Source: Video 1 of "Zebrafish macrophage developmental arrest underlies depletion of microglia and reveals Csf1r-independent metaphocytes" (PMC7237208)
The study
The authors use live imaging and RNA sequencing to ask how and when loss of Csf1r, a receptor that regulates macrophage development, affects macrophages in zebrafish. The mutants lack both fish copies of the gene (csf1ra and csf1rb).

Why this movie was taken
It is part of the description of the earliest (primitive) macrophages, which are born on the yolk. Living, anaesthetised embryos mounted in agarose were filmed by confocal microscopy from about 32 to 48 hours post fertilization. Left panel: wildtype control; right panel: csf1r double mutant. Green is GFP driven by the mpeg1 promoter, which marks macrophages; the embryo itself appears in grey. The white outline labelled 'yolk ball' in the opening frame marks the yolk in each panel. The printed clock runs from 0 to 912 min; the interval between images is not stated. Many frames in the file are repeats. Scale bar 100 µm.

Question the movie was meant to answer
What do the mpeg1-positive cells on the yolk do over this period, including whether and how often they divide, and does this differ between control and csf1r mutant?

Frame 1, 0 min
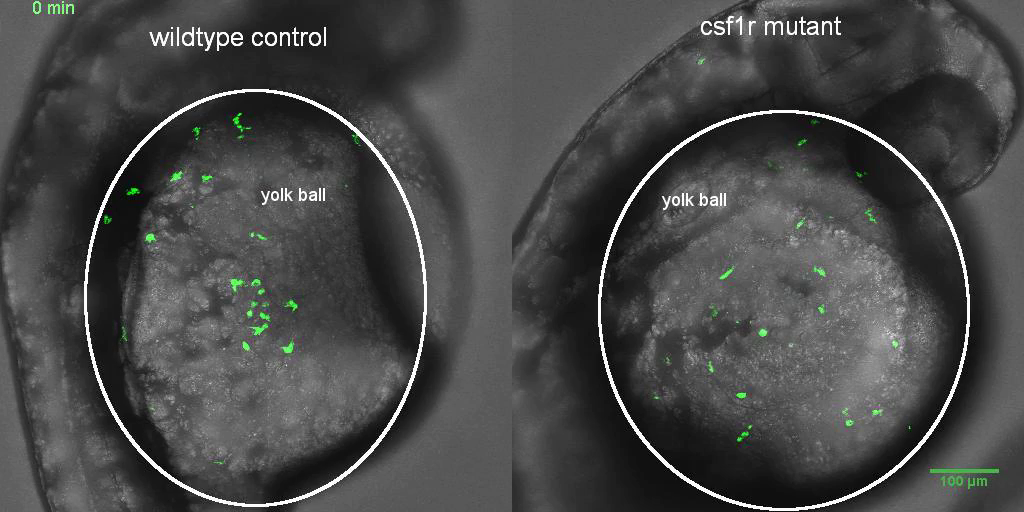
Primitive macrophages, the embryo's first, are spread over the yolk at about 32 hours post fertilization, and both genotypes have them. In zebrafish these cells are known to come from anterior lateral mesoderm and mature on the yolk, crawling in the thin space between the yolk syncytial layer and the overlying epithelium. From there they enter the blood or migrate through tissue to seed the head, skin and brain. Csf1r is a receptor tyrosine kinase that responds to Csf1 and Il34, and in macrophages it supports survival, proliferation and migration. Losing both copies therefore tests whether the early pool needs this signal to form, to expand or to disperse.

The mpeg1 reporter is on in roughly 20 or more cells per yolk, so macrophage specification has evidently gone ahead without Csf1r. Control cells include a tight group mid-yolk and others along the margin nearer the trunk and head; mutant cells are more evenly scattered, though the two embryos are mounted differently. Both sets include elongated or branched cells, a shape typical of crawling. One mutant cell on the central yolk is compact and round, which could mean approaching mitosis or merely a pause; a single frame shows no division. One mpeg1-positive cell already lies in the mutant's head region, outside the yolk.

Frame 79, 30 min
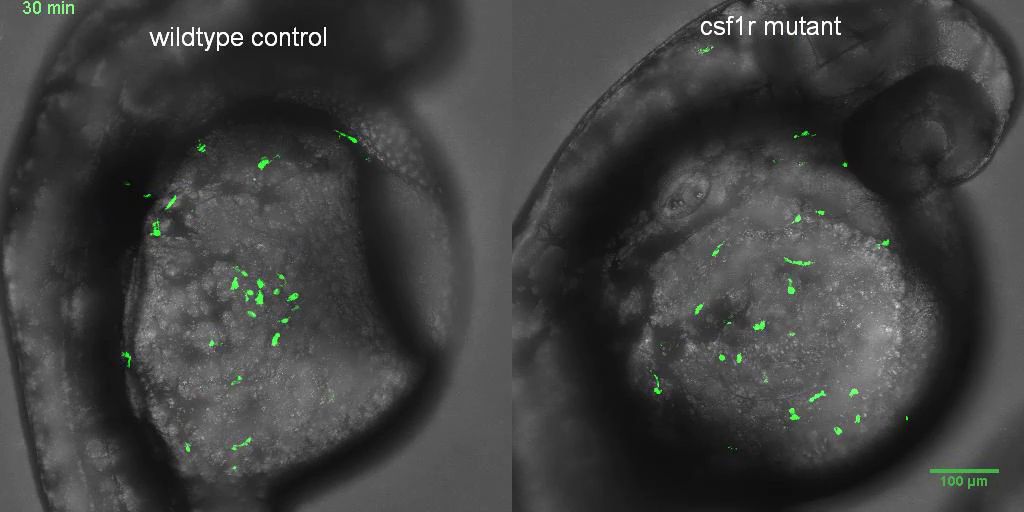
A Csf1r-deficient macrophage divides on the central yolk within the first half hour, so the early pool can proliferate without the receptor. The cell stays in place, smoothly round, from 0 to 15 min, under the authors' arrow at 6 min. It elongates at 18 min and is a touching pair of smaller, similar cells at the same spot by 21–24 min. Rounding as the cell releases its grip, then symmetric splitting, is what mitosis and cytokinesis look like when chromosomes are unlabelled. The daughters still touch at 30 min. Two other compact cells that come to lie side by side below them crawled in during this time, and their parentage is unclear.

In both genotypes the other macrophages patrol the yolk, crawling and reshaping within minutes, so early motility does not require Csf1r either. In the control, a cell dorsal to the mid-yolk cluster stretches out by 12 min, then turns and crawls toward the group at probably a few micrometres per minute. The cluster persists while its members rearrange, perhaps held by a local cue. More mpeg1-positive cells now lie on the control's lower yolk, which could reflect migration into view or newly activated reporter. A control cell near the upper yolk margin briefly looks two-lobed but is a single elongated cell by 30 min, so this was probably shape change.

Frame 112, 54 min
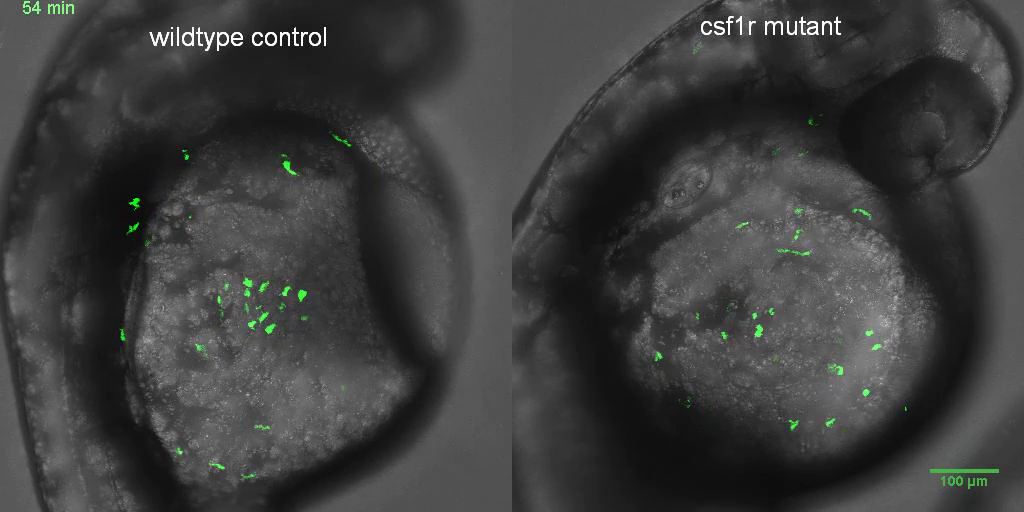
The macrophages of both genotypes keep roaming, and some now disperse from the yolk. In the control, two to three cells at the trunkward margin move about 35–50 µm onto the embryo's flank by 54 min, while the mid-yolk group stays together as its members reshuffle. In the mutant, a compact cell crawls dorsally, meets a nearly stationary elongated cell at 48 min and passes it by 54 min, at roughly 4–5 µm/min. Crawling at this pace evidently does not need Csf1r.

The two daughters of the mutant's central round cell complete their separation: they remain in contact until about 36 min, are distinct small cells side by side by 39 min, and then move independently. Daughters that stay attached for about 20 minutes before regaining grip and crawling are what late cytokinesis would give. Pairing without a rounded parent remains weak evidence: on the lower mutant yolk, two already separate cells converge by 39 min, touch, then part by 54 min.

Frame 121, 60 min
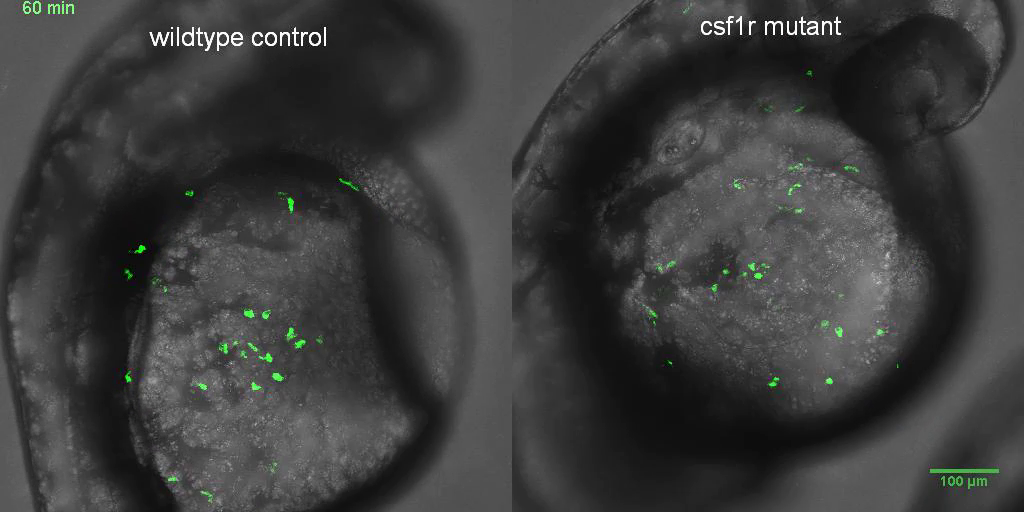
The control's mid-yolk group is loosening: its dorsal members crawl dorsally while others move ventrally, widening its span from about 65 to 105 µm in six minutes. If a local cue holds these macrophages, it does so only weakly. The control's flank cells barely move over the yolk and body in this interval once the abrupt shift of the whole view, about 60 µm, is allowed for.

Csf1r-deficient macrophages still crawl and reshape. Four central cells draw together, and the long dorsal cell appears somewhat shorter by 60 min, probably by retraction. On the mutant's lower yolk, a compact doublet at 54 min becomes two cells about 16 and then 23 µm apart. One is bright and solid, the other dim and hollow, and no rounded parent precedes them, so neighbours separating is more likely than a division. A nearby compact cell fades and disappears, perhaps by leaving the imaged depth or entering the blood; fading alone does not show death.

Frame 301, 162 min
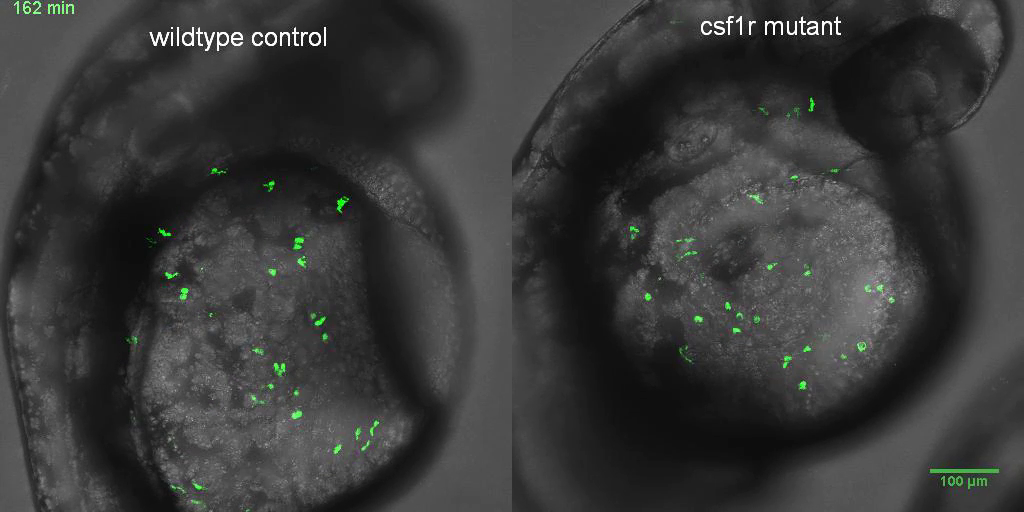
Control macrophages divide on the yolk in this interval, three of them in clear succession from rounding to paired daughters. At mid-yolk a cell rounds up from about 75 min, lies under the authors' arrow at 81 min, becomes two-lobed at 93 min and is a pair by 96 min; the daughters then crawl away. On the trunkward yolk an irregular cell stops, is smoothly round from about 138 to 159 min, with an arrow at 153 min, and by 162 min is two similar, touching cells at the same spot. On the ventral yolk a third cell, round from 147 min, has just become two-lobed at 162 min. Rounding, as the cell lets go of its surroundings, followed by symmetric splitting fits mitosis and cytokinesis, although no chromosomes are labelled.

A Csf1r-deficient macrophage on the trunkward yolk, also arrowed at 153 min, has been compact or round at one spot since about 120 min and is still single at 162 min, so it may be in mitosis.

The control's mid-yolk group has dispersed, further weakening the local-cue idea. Mutant cells still roam: a loose group gathers toward the head side of the yolk around 105–111 min, then spreads out. Roughly 27 control and 22 mutant cells are visible, so no large difference in pool size has emerged.

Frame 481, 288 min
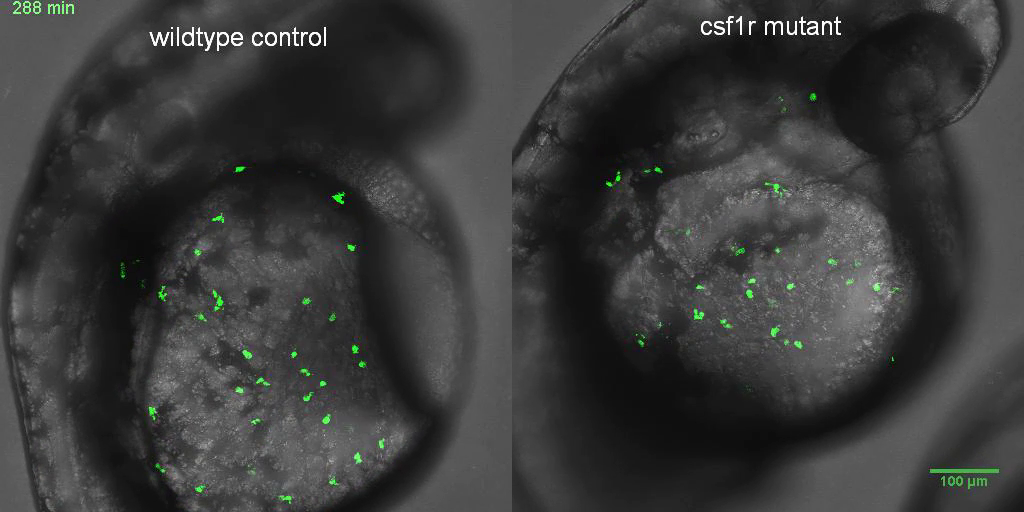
Control macrophages keep dividing on the yolk while continuing to roam. The ventral cell that was two-lobed at 162 min is two separate, round cells by 165 min; they touch again, elongate by about 180 min and crawl apart. On the upper yolk another cell, round and nearly still from about 195 to 213 min, splits into a matched pair between 213 and 216 min. At the earlier trunkward pair's site the daughters are branched by 171–183 min, as expected when they regain grip and resume crawling.

The arrowed Csf1r-deficient macrophage on the trunkward yolk probably divides too. It stays round until about 174 min, broadens and becomes lobed at 177–183 min, and is replaced by two or three dim, irregular bodies by 189–192 min. The split is less clean than in the control, so division is likely but fragmentation or a change of depth cannot be excluded. A mid-yolk mutant doublet at 246 min has no clear rounded parent.

Csf1r-deficient macrophages also disperse: a cell at the yolk margin probably crawls dorsally, and by 204 min two lie behind the ear, where cells remain through 288 min. Roughly 30 control and 20 mutant cells are now visible, but differing views and the mutant's emigration prevent reading this as reduced proliferation alone.

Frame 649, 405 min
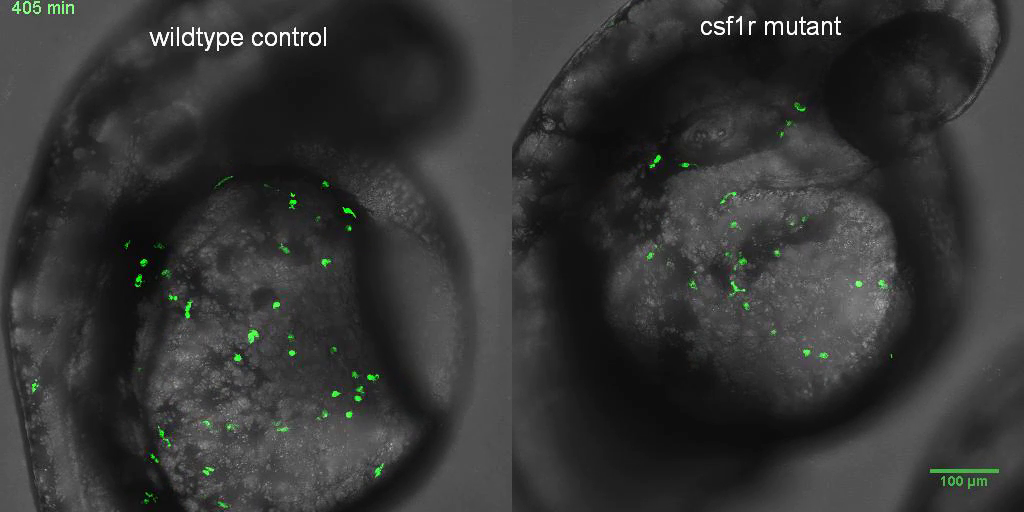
The control macrophage pool now looks larger while the mutant pool has not grown: roughly 35 mpeg1-positive cells are visible in the control by 405 min, against about 17–20 in the mutant. This would fit Csf1r supporting expansion, but the control view exposes more yolk, and immigration or newly active reporter could also add cells, just as emigration or loss from the imaged depth could remove them.

One more control division is probable. An upper-yolk cell is smoothly round from about 327 to 342 min, becomes lumpy and then two-lobed at 345–357 min, and is followed by two elongated, crawling cells at 369 min; a faint neighbour passes close by, so parentage is not perfect. A matched mid-yolk pair at 306 min is not a division: two separate cells meet there from 297 min and part again. No mutant cell clearly divides.

Control cells also leave or regroup: several collect beside the trunkward yolk margin, about six gather at the opposite edge by 405 min, and one appears on the distant dorsal trunk by an unseen route, perhaps the blood. Csf1r-deficient cells still move through tissue, one branching between ear and eye at 327 min and another probably crawling forward beneath the ear, so invasion persists without the receptor.

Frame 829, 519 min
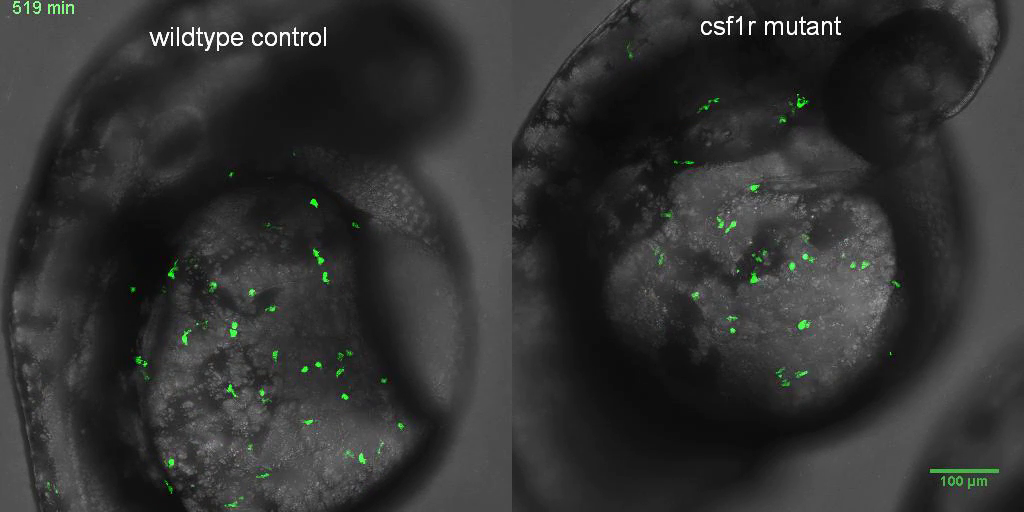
A Csf1r-deficient macrophage divides on the trunkward yolk, again without the receptor. At 423 min the authors' arrow points to a compact, bright cell beside a similar one. The two stay distinct; the arrowed one is smoothly round at 441–444 min, two-lobed at 447 min and a pair of smaller cells at the same spot by 450 min, which remain side by side through 459 min. The other original cell moves off whole, and further compact cells arrive, so six or so are grouped at 453–456 min before they spread by 477 min. The grouping is therefore mostly convergence plus one division. Csf1r is not strictly required for division, leaving open whether it sets the rate.

Control macrophages keep reshuffling without an unambiguous new division: the close upper-yolk pair at 477 min is a meeting of two already separate cells. Roughly 32 control and 25 mutant cells are visible, a narrower gap than at 405 min, so momentary counts depend partly on which cells are in view. Mutant cells also keep colonizing the head: one lies far dorsally from 435 min, and another probably crawls over the ear by 519 min.

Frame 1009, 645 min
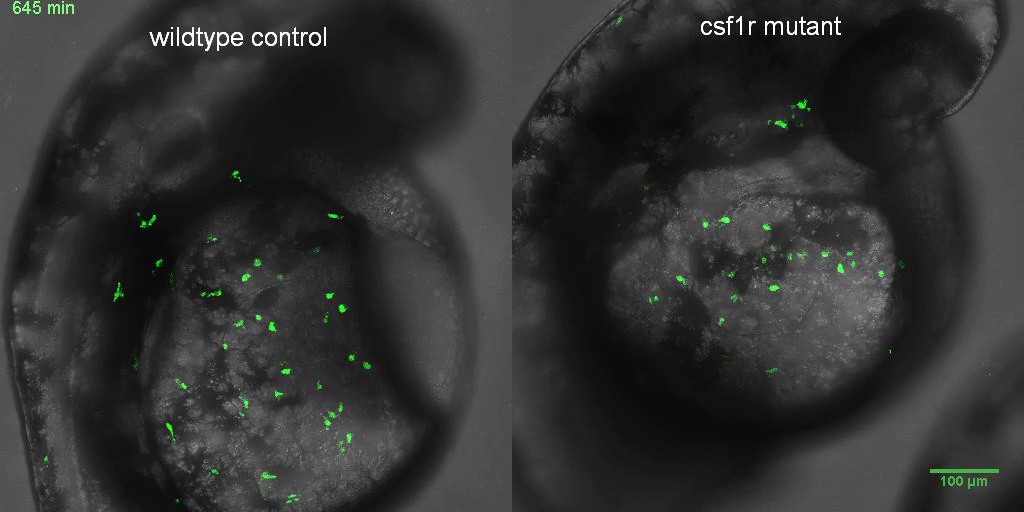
Macrophages of both genotypes are now moving from the yolk into embryonic tissue or relocating within it, so Csf1r is still not required for tissue migration. In the control, branched cells gather along the dorsal trunkward margin at 582 min. By 645 min one such cell lies well beyond the yolk near the ear and another extends processes on the flank, though their exact tracks are uncertain. In the mutant, the cell that had reached the ear region crawls forward about 70 µm by 561 min (about 1.7 µm/min), then stays beside a branched cell behind the eye.

No cell of either genotype clearly divides in this interval. Close groups form because roaming cells meet: at mid-yolk in the control, three already separate cells converge, touch at 621–624 min and part again by about 630 min. Division on the yolk is thus an occasional event, set against constant movement.

Mutant cells have mostly left the lower yolk. About 20 mutant cells are visible, roughly 16 of them on the yolk, versus about 33 visible in the control; emigration, as well as slower proliferation, could contribute to that gap.

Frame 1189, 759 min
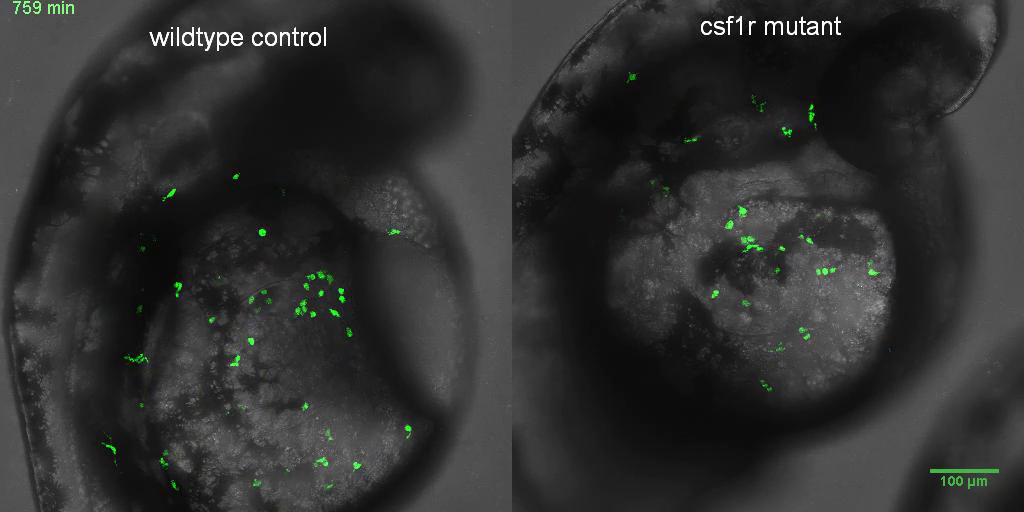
A control macrophage divides on the head-side yolk, with the full sequence visible. It stays at one spot from about 687 min, is smoothly round under the authors' arrow at 720 min and still single at 738 min, elongates at 741 min, and is two smaller cells in contact by 747 min, which stay touching through 759 min. The rounding lasts at least about 20 minutes and the split only a few, the timing expected of mitosis followed by cytokinesis. Higher on the yolk, another control cell goes from branched to smoothly round between 720 and 759 min, probably preparing for mitosis.

Around the arrowed cell, about 15 compact cells now form a loose ring roughly 75 µm across. Most evidently converged from about 708 min onward, with division adding one; a shared attractant is a guess.

Csf1r-deficient macrophages crowd the dorsal yolk at 720–738 min, then partly spread out. Three abutting mid-yolk cells at 759 min lack a visible parent. The mutant head now holds about five cells, up from two or three, so tissue colonization continues without Csf1r.

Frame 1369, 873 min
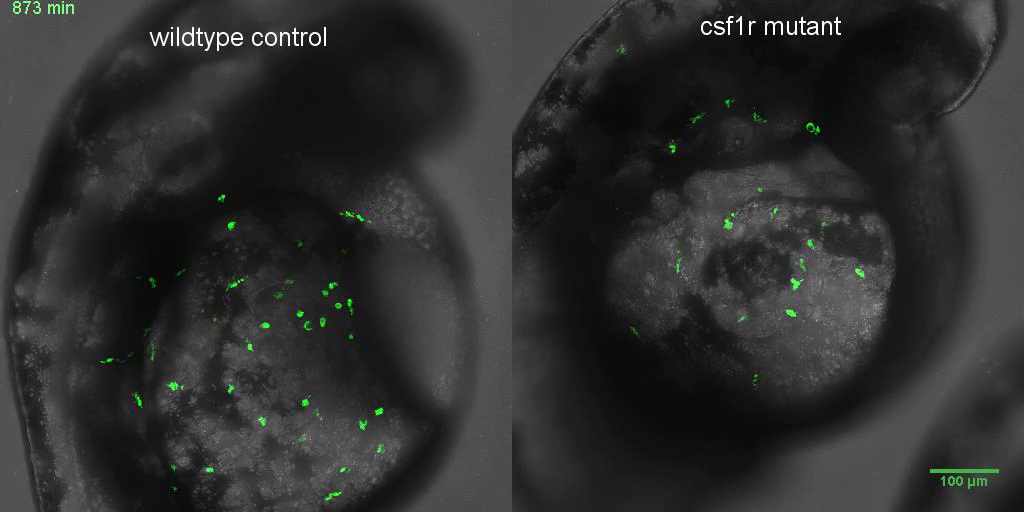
Macrophages of both genotypes divide on the yolk in this interval. In the control, the isolated round cell on the upper yolk, as predicted at 759 min, becomes two-lobed at 774 min and a symmetric pair at the same spot by 780 min; the two cells are about 30 µm apart at 801 min and irregular and roughly 40 µm apart at 810 min. With no close neighbour to confuse parentage, this shows daughters resuming crawling within about half an hour. A second isolated control cell, at the head-side yolk margin, is round from about 834 to 849 min, splits at 852–858 min, and its daughters are already stretched out by 873 min.

A Csf1r-deficient macrophage on the dorsal yolk does the same. Arrowed at 801 min and smoothly round until 813 min, it elongates at 816 min and separates into two cells by 828–831 min, while a neighbouring cell stays distinct throughout. Division without the receptor is thus clear, though this does not show an equal rate.

The control's ring of cells loosens after about 831 min, so the gathering was transient. Control cells reach the ear and lie stretched along the flank, while five or six mutant cells occupy the head. One of these, behind the eye, is ring-shaped from about 846 min to 873 min, perhaps around an engulfed particle or vacuole.

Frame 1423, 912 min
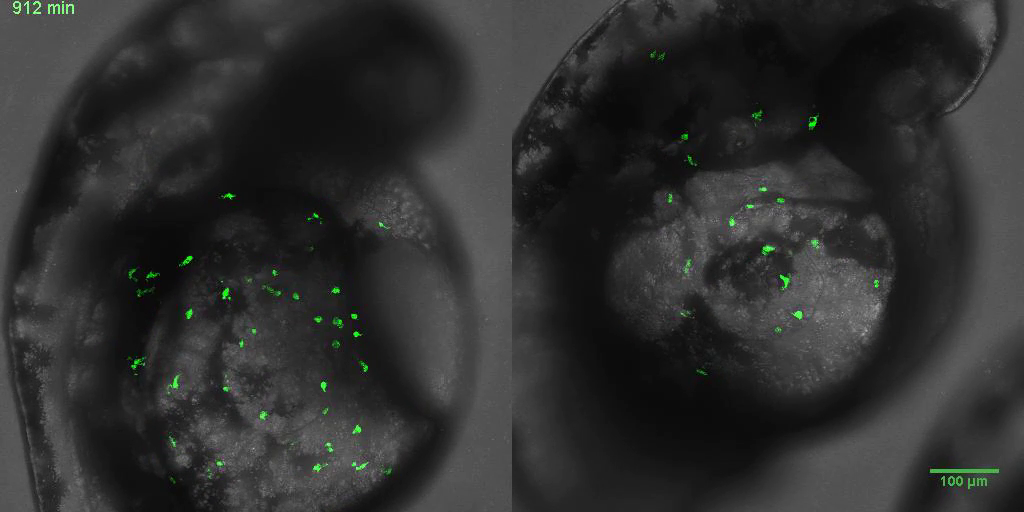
Control macrophages keep roaming to the end of the movie (about 48 hours). The two daughters at the head-side yolk margin stretch out and crawl apart, about 50 µm between them at 882 min. Near the dorsal margin two other control cells meet end to end at 885 min, then part, one crawling toward the trunk at about 4 µm/min. Branched cells collect on the flank beyond the yolk. No new division is seen: at mid-yolk a cell touches a neighbour at 885 min and then stays round and single through 909 min, while the neighbour leaves and another cell arrives, so the two cells there at 912 min are neighbours.

Csf1r-deficient macrophages still move on the yolk and in the head, without a clear new division. The ring-shaped head cell still has a dark centre at 912 min, favouring a vacuole or engulfed particle over a passing fold; similar hollow cells are present on the control yolk, so this is not a mutant trait.

Overall, roughly 35 control and 18 mutant cells are visible, about a dozen of the latter on the yolk. Csf1r is dispensable for early formation, migration and division. Its loss may limit expansion, but one embryo each, differing views, emigration and few divisions prevent measuring a rate.

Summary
Primitive macrophages crawl over the yolk, divide there and disperse into embryonic tissue. At 0 min (about 32 hours post fertilization), both genotypes have roughly 20 mpeg1-positive cells in view, so macrophage specification does not require Csf1r. Both pools crawl and reshape from the first minutes, at up to roughly 5 µm/min. The control's mid-yolk group loosens by 60 min and disperses by 162 min.

In both genotypes some cells stop, become smoothly round and split into matched pairs whose daughters resume crawling within about half an hour. In the control this happens at 93–96, 159–162, 162–165, 213–216, 741–747, 774–780 and 852–858 min. In the mutant it happens at 15–24, 444–450 and 813–831 min.

The control rises to about 35 visible cells by 405 min and stays near there. Csf1r-deficient macrophages fluctuate between about 15 and 25. They lie around the ear and eye from about 200 min or earlier, with five or six in the head by 912 min. Control cells also reach the ear region and flank, so neither motility nor first tissue entry visibly needs Csf1r before 48 hours. This does not exclude a later defect: the study's recording from 56 hours shows fewer macrophages in the mutant head.

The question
The movie answers most of it. Yolk macrophages of both genotypes roam, disperse and divide. I find seven clear control divisions and one probable (345–357 min), against three clear mutant divisions and one probable (177–192 min). Division is occasional in both: roughly one event per two to four hours in each view. Most close pairs and clusters are roaming cells that meet and part.

The control has about twice as many divisions but also about one and a half times as many visible cells, so the frequency per cell is not clearly different with so few events. Roughly equal starting pools become about 35 against 18 visible cells. Slower proliferation in the mutant fits this, but so do emigration, loss from view and new reporter activation; the divisions seen account for only about half of the control's gain. One embryo each, different views and unlabelled chromosomes prevent proving a rate difference.

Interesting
Control macrophages gather and disperse repeatedly: the mid-yolk group at 0 min, then a ring of about 15 cells at 708–831 min. The gathering is clear; a shared attractant, such as dying cells or debris, is a guess. Labelling dying cells and tracking many embryos would test this, as would a small laser wound on the yolk.

A mutant head macrophage keeps a dark centre from about 846 to 912 min, and similar hollow cells appear on both yolks (for example in the mutant at 81–93 min and in the control at 882–903 min). They may hold engulfed particles or vacuoles, which would mean phagocytosis without Csf1r. I am fairly sure of the hollows and unsure of their content. Z-stacks with a lysosomal dye and labelled apoptotic cells would tell.

Csf1r-deficient macrophages largely leave the lower yolk by 645 min, while control cells still occupy theirs at 912 min. This could mean poor replacement by division, directed emigration toward the head, or mounting. In fish lacking the Csf1r ligand Il34, yolk macrophage numbers are normal at 2 days but over 80% fewer cells reach the head (PMC6451432), so distribution and proliferation can be uncoupled. Photoconverting lower-yolk cells in identically mounted siblings, with a chromosome reporter, would separate these.

